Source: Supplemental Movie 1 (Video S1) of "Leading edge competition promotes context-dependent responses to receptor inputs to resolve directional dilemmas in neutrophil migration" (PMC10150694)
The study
The authors put HL60 neutrophil-like cells in microfluidic channels containing obstacles, and use live imaging, statistical learning and optogenetic receptor activation to study how a migrating cell deals with a choice between two paths.

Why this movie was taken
It is part of the basic description of an untreated cell meeting a symmetric choice. A differentiated HL60 cell expressing actin-YFP and myosin regulatory light chain (MRLC)-mApple moves in a channel 6 µm wide and 3 µm high, in a gradient of the chemoattractant fMLF (100 nM source). The channel divides into two equivalent branches around an elongated oval obstacle and rejoins beyond it. Panels, left to right: merged (phase contrast with both fluorescence signals; actin appears to be green and myosin magenta, though the colours are not stated), phase contrast, actin, myosin (the last three in grayscale). Epifluorescence, 100× objective, one image every 3 s, printed clock 0 to 99 s. Scale bar 10 µm.

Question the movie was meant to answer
How do cell shape and the distributions of actin and myosin change over time when a cell meets a symmetric bifurcation?

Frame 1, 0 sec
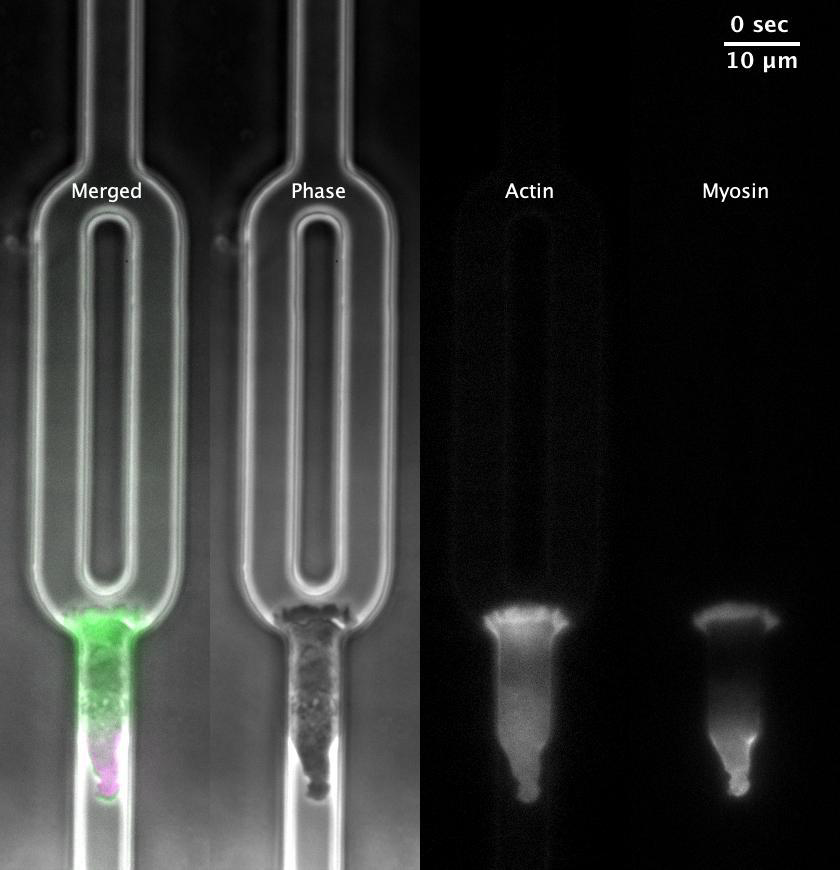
This is a differentiated HL60 cell, a neutrophil-like amoeboid migrator. At its front, chemoattractant receptors sensing fMLF normally drive Rac- and Arp2/3-dependent actin assembly that pushes the membrane forward. At its rear, RhoA-activated myosin II contracts the cortex and retracts the tail. From other work, the two modules inhibit each other locally (PMC13279283), which helps keep a single front and a single back. The fork tests that polarity: two equivalent branches could each support a front, and the cell must eventually commit its body to one.

The cell is already strongly polarised and has just reached the junction. Its body, about 25 µm long, plugs the inlet channel, while its actin-rich leading edge has fanned out beyond the channel's width to both sides, just short of the obstacle. The front is still one continuous, nearly symmetric sheet, so neither branch is favoured yet. MRLC is concentrated in the rear, which has narrowed away from the walls into a knobbed uropod, as expected where myosin contracts the cortex. MRLC also forms a band along the front, with little in the mid-body, where the nucleus may exclude it. Relative to actin, MRLC is about four times stronger at the front than in the mid-body, so bleed-through from actin should explain only a minor part of the band (if display is linear): the protrusion probably carries some myosin. MRLC abundance alone does not report contractile activity.

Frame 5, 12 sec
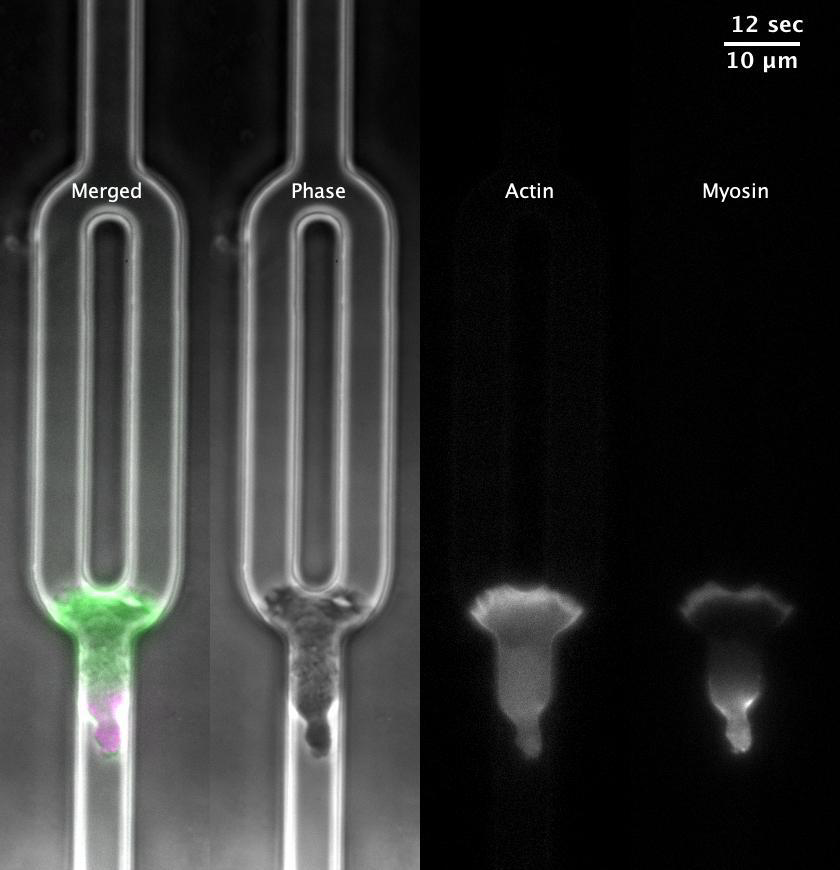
The cell is moving its body into the junction while its front starts to split around the obstacle, with neither branch favoured yet. Actin assembly has pushed the leading edge outward on both sides, widening it from about 11 to 15 µm. Where its centre meets the obstacle, the edge has become notched. The obstacle probably blocks the membrane there while polymerisation continues on either side, making two shallow lobes of one still-connected sheet.

The rear has advanced about 6 µm in 12 s (roughly 0.5 µm/s), farther than the blocked centre of the front, so the cell has shortened as its contents move into the broader head. MRLC stays concentrated in the rear, brightest on one shoulder where the body leaves the wall, and the uropod has pinched into a neck and bulb. This fits contraction of the rear cortex driving retraction, though front traction could also pull the tail along. The fainter MRLC band still tracks the actin edge and stays far stronger, relative to actin, than the mid-body signal, again too strong to be mainly bleed-through.

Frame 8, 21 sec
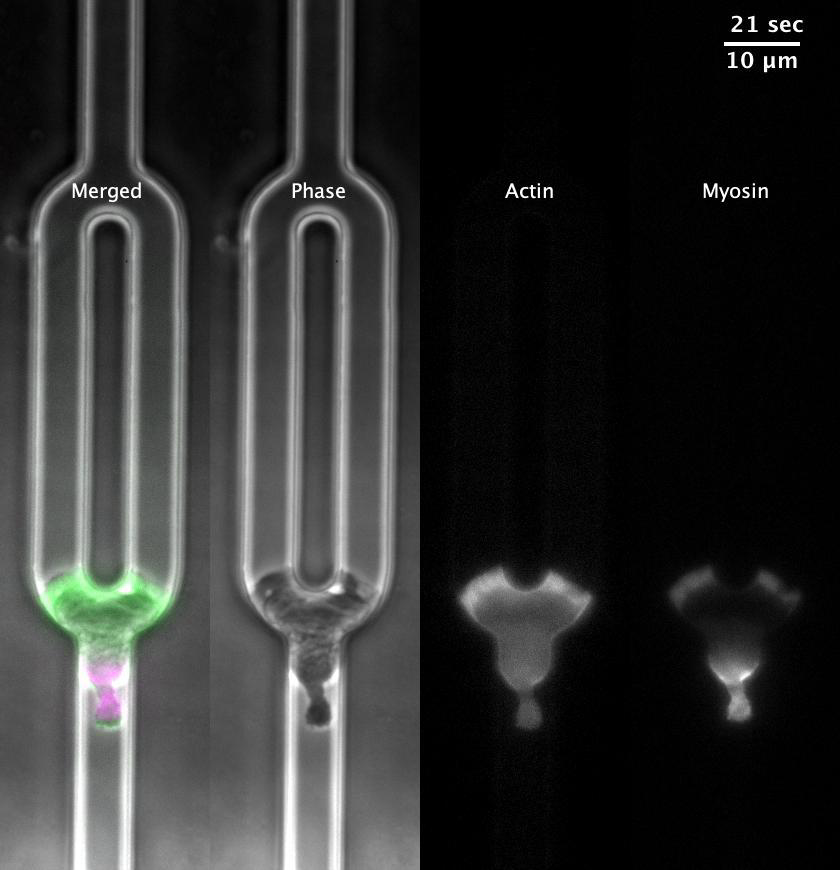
The cell has turned its single front into two, one entering each branch, while its body and contractile rear remain shared. The actin-rich band, still continuous at 12 s, has thinned and dimmed where the membrane presses against the obstacle, leaving strong actin in two lateral lobes. Assembly there has probably fallen because the blocked edge cannot advance, or because the two free lobes draw away actin and its activators. The lobes have advanced about 2 µm and look nearly matched, so neither has won yet.

The uropod has moved about 4 µm in 9 s, keeping its earlier speed and outpacing the lobes, so the cell keeps shortening as its contents fill the junction. MRLC now lines both shoulders of the body's rear above the neck, still brightest on one side, consistent with cortical contraction driving contents forward. The frontal MRLC band has gapped exactly where actin was lost, as expected if frontal myosin associates with the protruding actin network; bleed-through would add the same gap but can supply only a minor part of this signal.

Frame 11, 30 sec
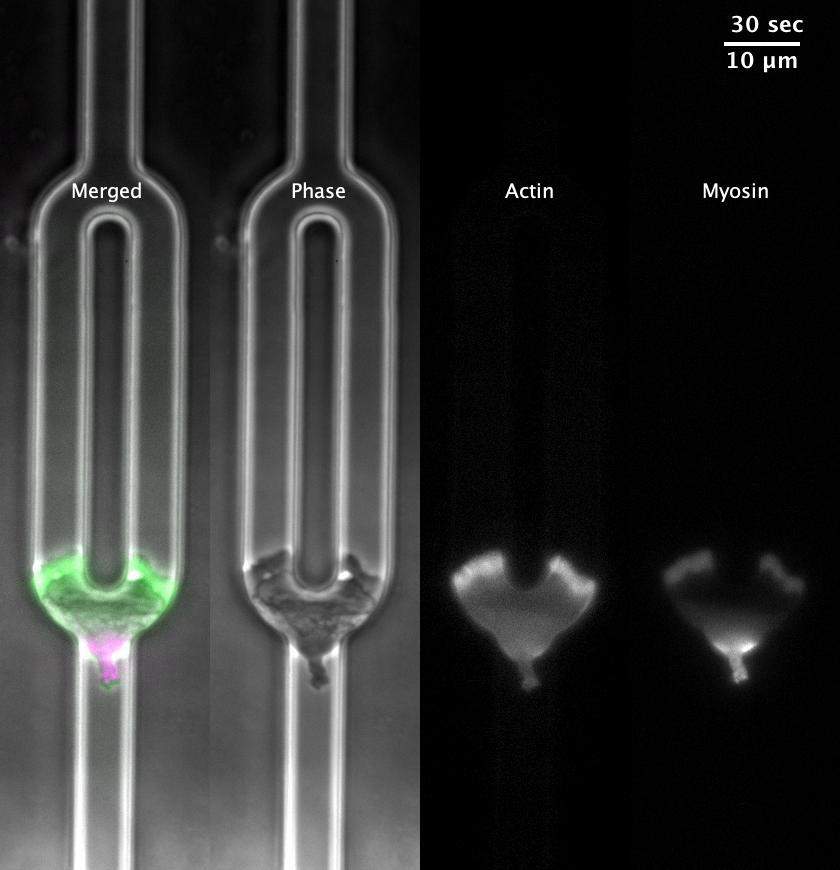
The cell has almost emptied its body out of the inlet and is feeding both fronts at once. The rear of the body has advanced about 4 µm in 9 s, while each lobe has gained a little over 2 µm. That is roughly what constant volume predicts when contents from one 6 µm channel are shared between two, and the cell's projected area does stay constant, so the slower lobes need not mean weaker actin assembly.

Actin along the obstacle has fallen to about body level, leaving two separate, sharply bounded lobes. They remain similarly bright; one is slightly ahead and smoother, while the other has a kinked edge, too small a difference to call a winner.

The uropod tip has moved faster than the body's rear, about 5 µm, and its bulb has shrunk as its contents were probably drawn through the neck. MRLC persists as a crescent where the body narrows into the tail, suggesting that a single contractile rear still serves both fronts.

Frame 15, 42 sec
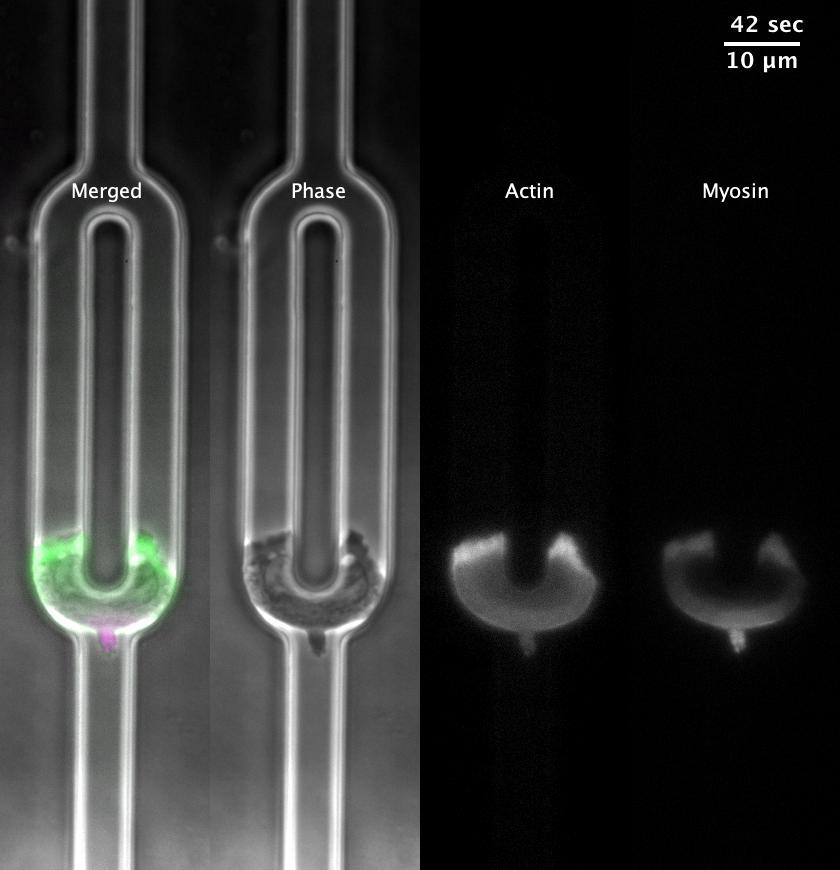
The cell has finished moving its body out of the inlet and now sits as a crescent around the obstacle, still supporting two fronts. The body's rear has rounded from a wedge into a broad curve, leaving only a thin uropod stub behind. The uropod tip slowed from about 0.5 to 0.25 µm/s, while both fronts kept advancing at roughly 0.2 µm/s.

MRLC's intense crescent has dimmed and spread into a weaker band along the whole curved rear, though the stub stays bright. Rear myosin may be dispersing over a longer cortex or disassembling as the tail retracts; either could leave contraction less focused, but dimming does not measure force.

The fronts now differ in shape rather than reach. The smoother one spans its branch; the kinked one has narrowed to a point along the obstacle, its outer side nearly stalled and dimmer in actin. Uneven assembly within that lobe is likely, but the tips are level, so no branch has won.

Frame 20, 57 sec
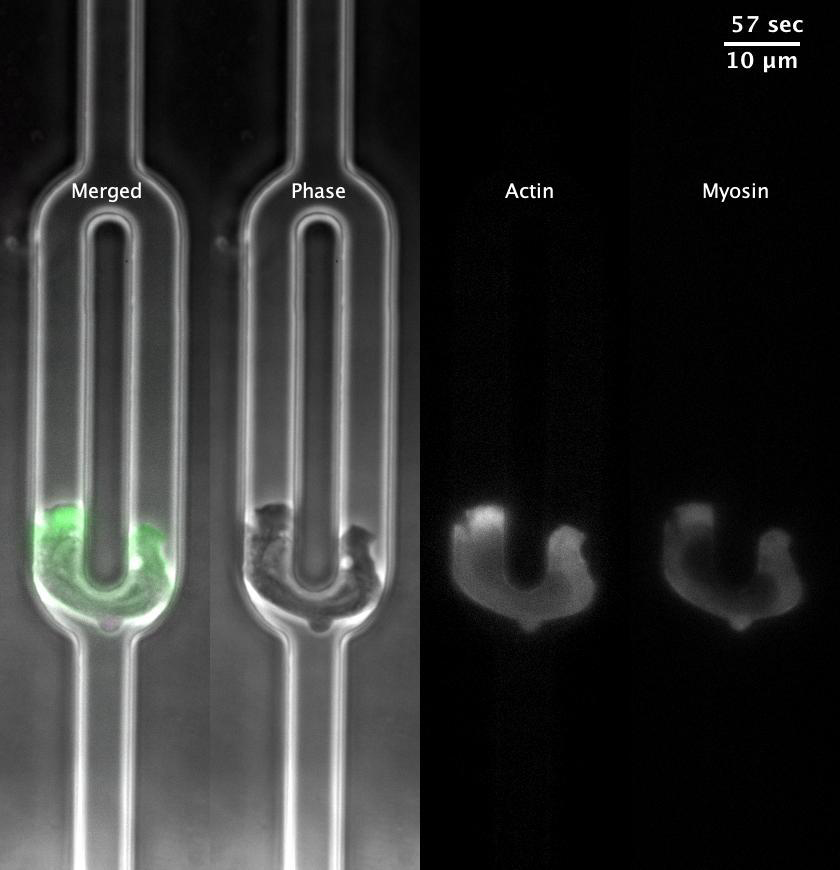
The symmetry between the fronts has broken: one branch keeps a strong protrusive front while the other stalls, though the cell still occupies both. The smoother front advanced nearly 4 µm in 15 s (about 0.25 µm/s). The kinked one gained only about 1 µm, all by 51 s, and its sharp actin band faded into a diffuse, rounded lobe as the lead opened. Front-promoting activity has probably dropped there through competition for shared activators or through membrane tension, which in neutrophils inhibits actin assembly at a distance (PMC4900667); these images cannot separate them. Even the leading front is uneven, with actin strongest beside the obstacle and its outer edge lagging.

The uropod has shortened to a small bump, and the rear MRLC has dimmed further. MRLC has spread along the outer flanks of both arms, rising to a similar level relative to actin on the winning and the losing side. The stalled lobe's MRLC is somewhat lower than the leading one's, as its actin is. So myosin is dispersing from the old uropod along the whole rear, with no clear preference yet for the losing branch, which has not visibly retracted. The loser's front has failed without a selective build-up of myosin in it, although equal MRLC does not prove equal contraction.

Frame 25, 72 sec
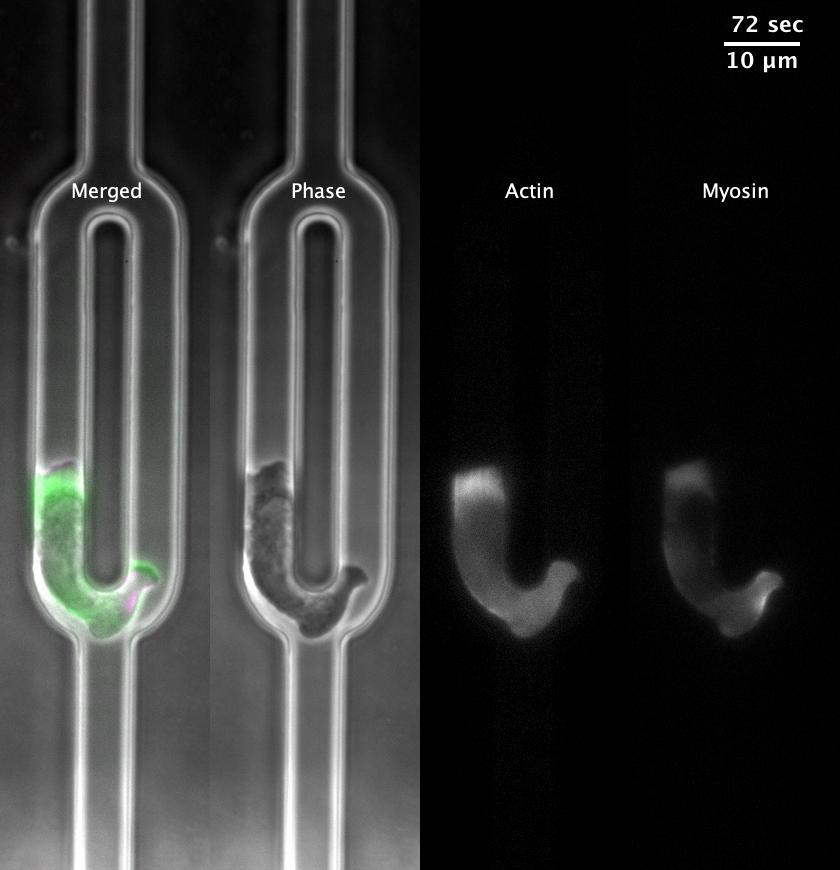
The cell has committed to one branch, and the losing arm is becoming its new rear. Actin has filled in across the winning front, whose outer edge caught up as it advanced about 5 µm (about 0.35 µm/s, faster than before). The losing arm peels off its outer wall. Both arms' outer flanks show a thin MRLC line at 60–63 s; then the winner's fades while the loser's shoulder brightens and sharpens into an intense strip by 69 s. The losing tip barely retreats at first, then speeds up to roughly 0.7 µm/s by 72 s, about 5 µm in all.

Selective myosin build-up with accelerating retraction fits cortical contraction pulling the arm in, although lost adhesion or support from actin could contribute. The strip has no matching actin peak, arguing against bleed-through or thickness. The actin rim on the retracting tip in the merge probably reflects sequential imaging, not renewed assembly.

The old uropod bump has merged into a rounded bulge that shifts nearly 1 µm back toward the inlet, so contents from the collapsing arm probably fill the rear as well as pass toward the winner. Whole-cell MRLC stays nearly level, so the strip probably gathers existing myosin, by flow from the old rear or local recruitment.

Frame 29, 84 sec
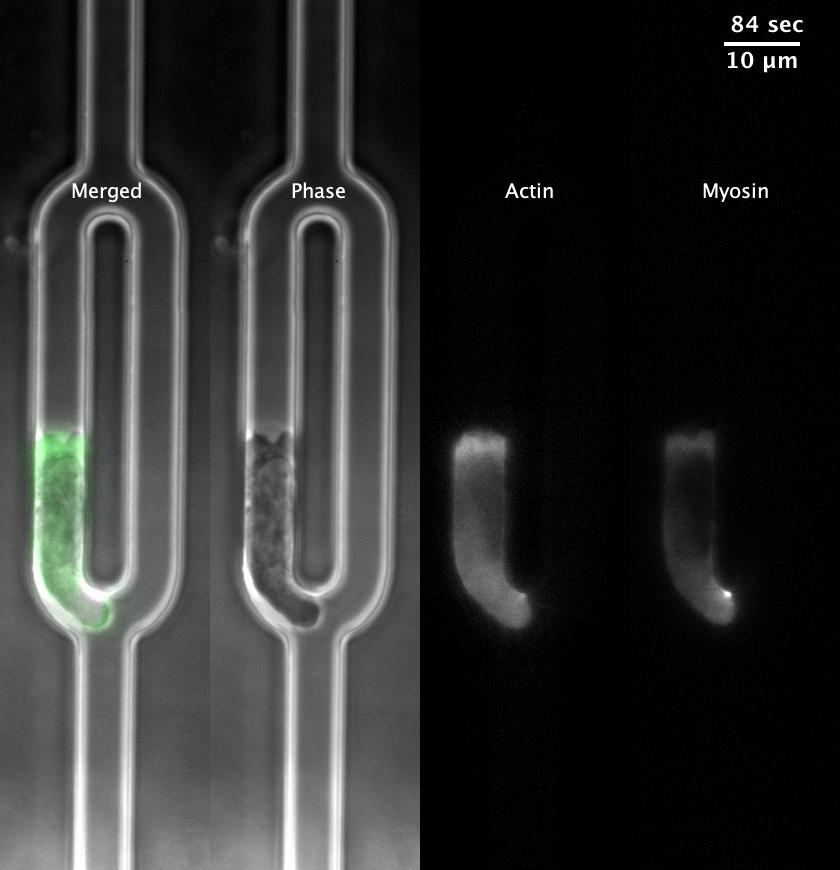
The cell has resolved its choice: the losing arm has withdrawn, leaving one front in the winning branch and one blunt rear at the junction. Retraction was fastest at first (about 0.8 µm/s) and slowed as the arm shrank to a nub and merged with the old rear bulge, so the new rear combines both.

MRLC condensed from a strip along the arm's outer edge into an intense spot on the remnant, which lies beside the obstacle by 78 s and persists on the rounded rear. A shrinking cortex probably concentrated its myosin there, though further recruitment is possible. Actin has only a small peak at the spot, much weaker than MRLC's, so compacted cortex may contribute but thickness alone does not explain it. A faint cortical MRLC line also runs ahead of the spot along the obstacle-facing flank from about 78 s.

The winning front kept advancing at about 0.4 µm/s, only slightly faster than before and with no clear surge during the fastest retraction, so contractile pressure is not obviously driving it. Its actin band has become shallower and its edge notched, suggesting locally uneven assembly. The MRLC band follows the same notch, consistent with myosin associated with the protruding network; bleed-through may add to it.

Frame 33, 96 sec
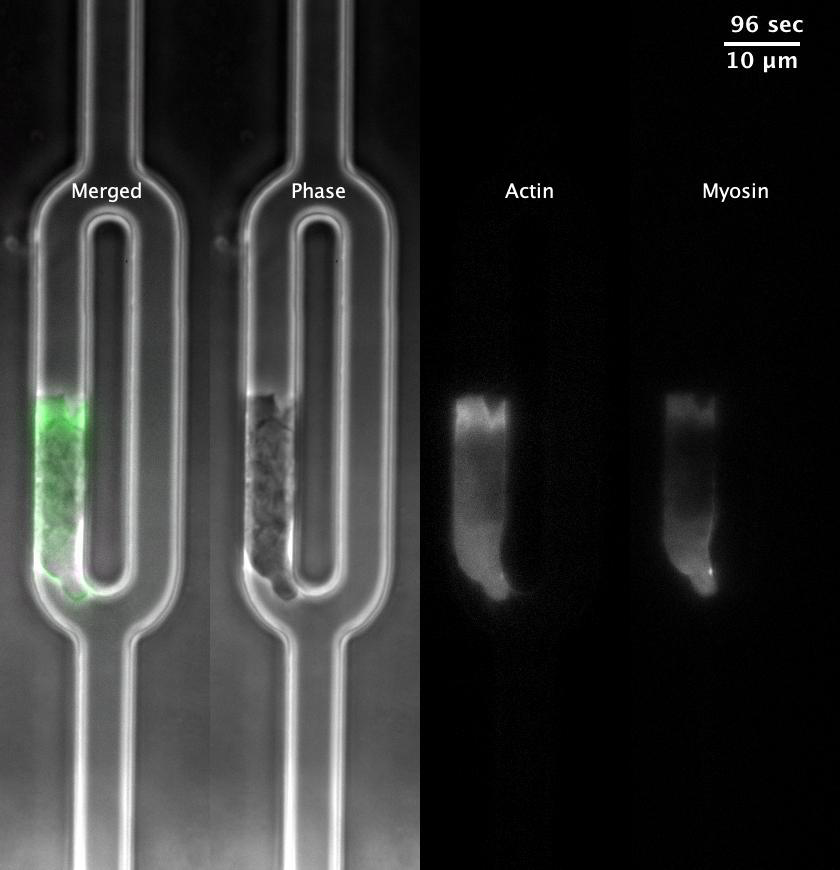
The cell has switched from resolving its choice to migrating steadily in one branch with a single front and a single rear. Both ends move between 4 and 5 µm in 12 s (roughly 0.4 µm/s), so the body keeps its length as its rear leaves the junction.

The blunt rear is tapering into a small, uropod-like knob as its sides pull away from the walls. The intense MRLC spot travels with it but shrinks and dims, while the cortical MRLC line on the obstacle-facing side, faint at 84 s, strengthens from about 87 s near the rear. Myosin is probably redistributing or partly disassembling as the cortex remodels into an ordinary rear. A faint actin-positive thread behind the knob may be a retraction fibre, hinting at residual adhesion.

Actin assembly stays uneven: the earlier notch fills in by about 90 s as a new one opens near the obstacle side and deepens to about 2 µm. The band behind it has deepened and overall advance continues, so this gap looks like a local lapse, not loss of the front.

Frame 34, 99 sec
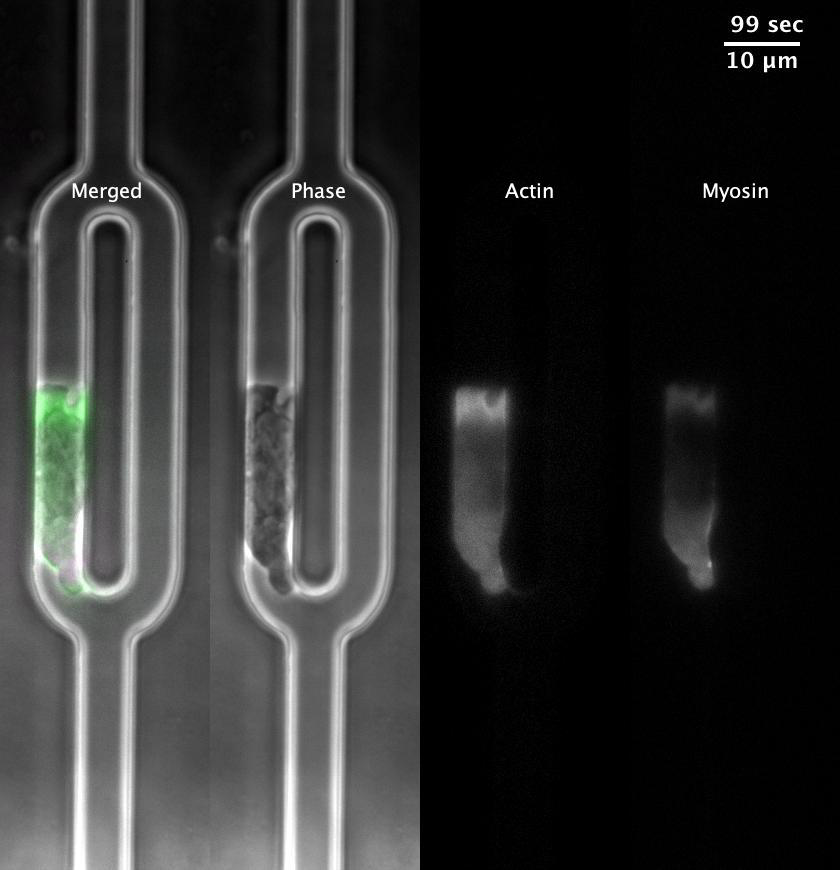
The cell keeps migrating in its chosen branch with polarity intact: front and uropod both advance about 1 µm in 3 s, so length is maintained and the losing branch shows no new front.

The front's notch has changed from a V to a rounded pocket with a narrower mouth, as the larger lobe bulges toward the obstacle wall. Its floor moved forward with the rest of the edge, so it is no longer deepening. Actin assembly has probably resumed around it, supporting a local lapse.

The uropod is pinching into a clearer neck and knob while the outer flank peels farther off the wall. The MRLC spot at the neck has dimmed and shrunk, and the cortical MRLC line ahead of it on the obstacle-facing flank is brighter. Some myosin may be spreading from spot to line, though local recruitment would look the same. The actin-positive thread stayed roughly in place as the knob moved past, strengthening the reading of a wall-anchored retraction fibre.

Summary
The migrating cell couples an actin-assembling front to a myosin-rich rear that retracts. At the fork it split the front, kept one shared rear, and later turned the losing front into part of a new rear. At 0 s one actin-rich sheet reached the junction with MRLC concentrated in the uropod. By 21 s the obstacle had divided the sheet into two nearly matched lobes, while the rear advanced at about 0.5 µm/s. By 42 s the cell was a crescent with level fronts and dimming rear MRLC. Symmetry broke by 57 s: one front kept advancing while the other stalled and lost its sharp actin band, with MRLC spread along both arms' outer flanks. After 63 s MRLC rose selectively on the losing arm's outer edge, and fast retraction was under way by 72 s. By 84 s one front and one blunt rear remained. By 99 s the cell was migrating steadily at about 0.4 µm/s and re-forming a uropod. Competition for activators, membrane tension and contraction probably all contribute, but the movie cannot separate them.

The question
The cell goes from a single-fronted plug (0 s) to a two-lobed shape (21 s), a crescent with an uneven pair of fronts (57 s), and then one elongated body (84–99 s). Actin starts as one band, splits into two lobes, fades in the loser and persists in the winner. Myosin starts in the uropod, disperses along the broad rear and both flanks (42–60 s), accumulates on the losing arm (63–72 s), condenses into a spot on the new rear (84 s), then dims there as a cortical line strengthens (99 s). A weaker MRLC band follows the fronts; it is too strong relative to the mid-body to be mainly bleed-through if the display is linear. The movie answers the descriptive question clearly for this cell. It answers only partly overall, because one cell cannot show typical timing or cause.

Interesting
1. The losing front weakened by 57 s, while MRLC was still rising alike on both arms' flanks; only after about 63 s did the losing arm gain it selectively. Loss of front activity may therefore permit myosin accumulation, rather than selective myosin build-up stopping the front. The order is fairly clear here; causation is uncertain, since MRLC does not report contraction. Test it by timing many cells with Rac and RhoA activity sensors, and by inhibiting ROCK or myosin before the stall.

2. The winner sped up gradually from about 0.25 to 0.4 µm/s as the loser stalled and began to empty, but did not surge at the fastest retraction. Released front activators, lower tension or contents moving from the arm could each contribute. My confidence is low, given 3 s sampling and one cell. Test it with volume and tension measurements, and by locally triggering retraction of one arm.

3. MRLC gathered into an intense spot with only a small actin peak, while whole-cell MRLC stayed nearly level; the spot then faded as a cortical line brightened. The new rear may inherit and redistribute the arm's myosin. The spot is clear; its source is not. Photoconvertible MRLC could separate transport from recruitment.

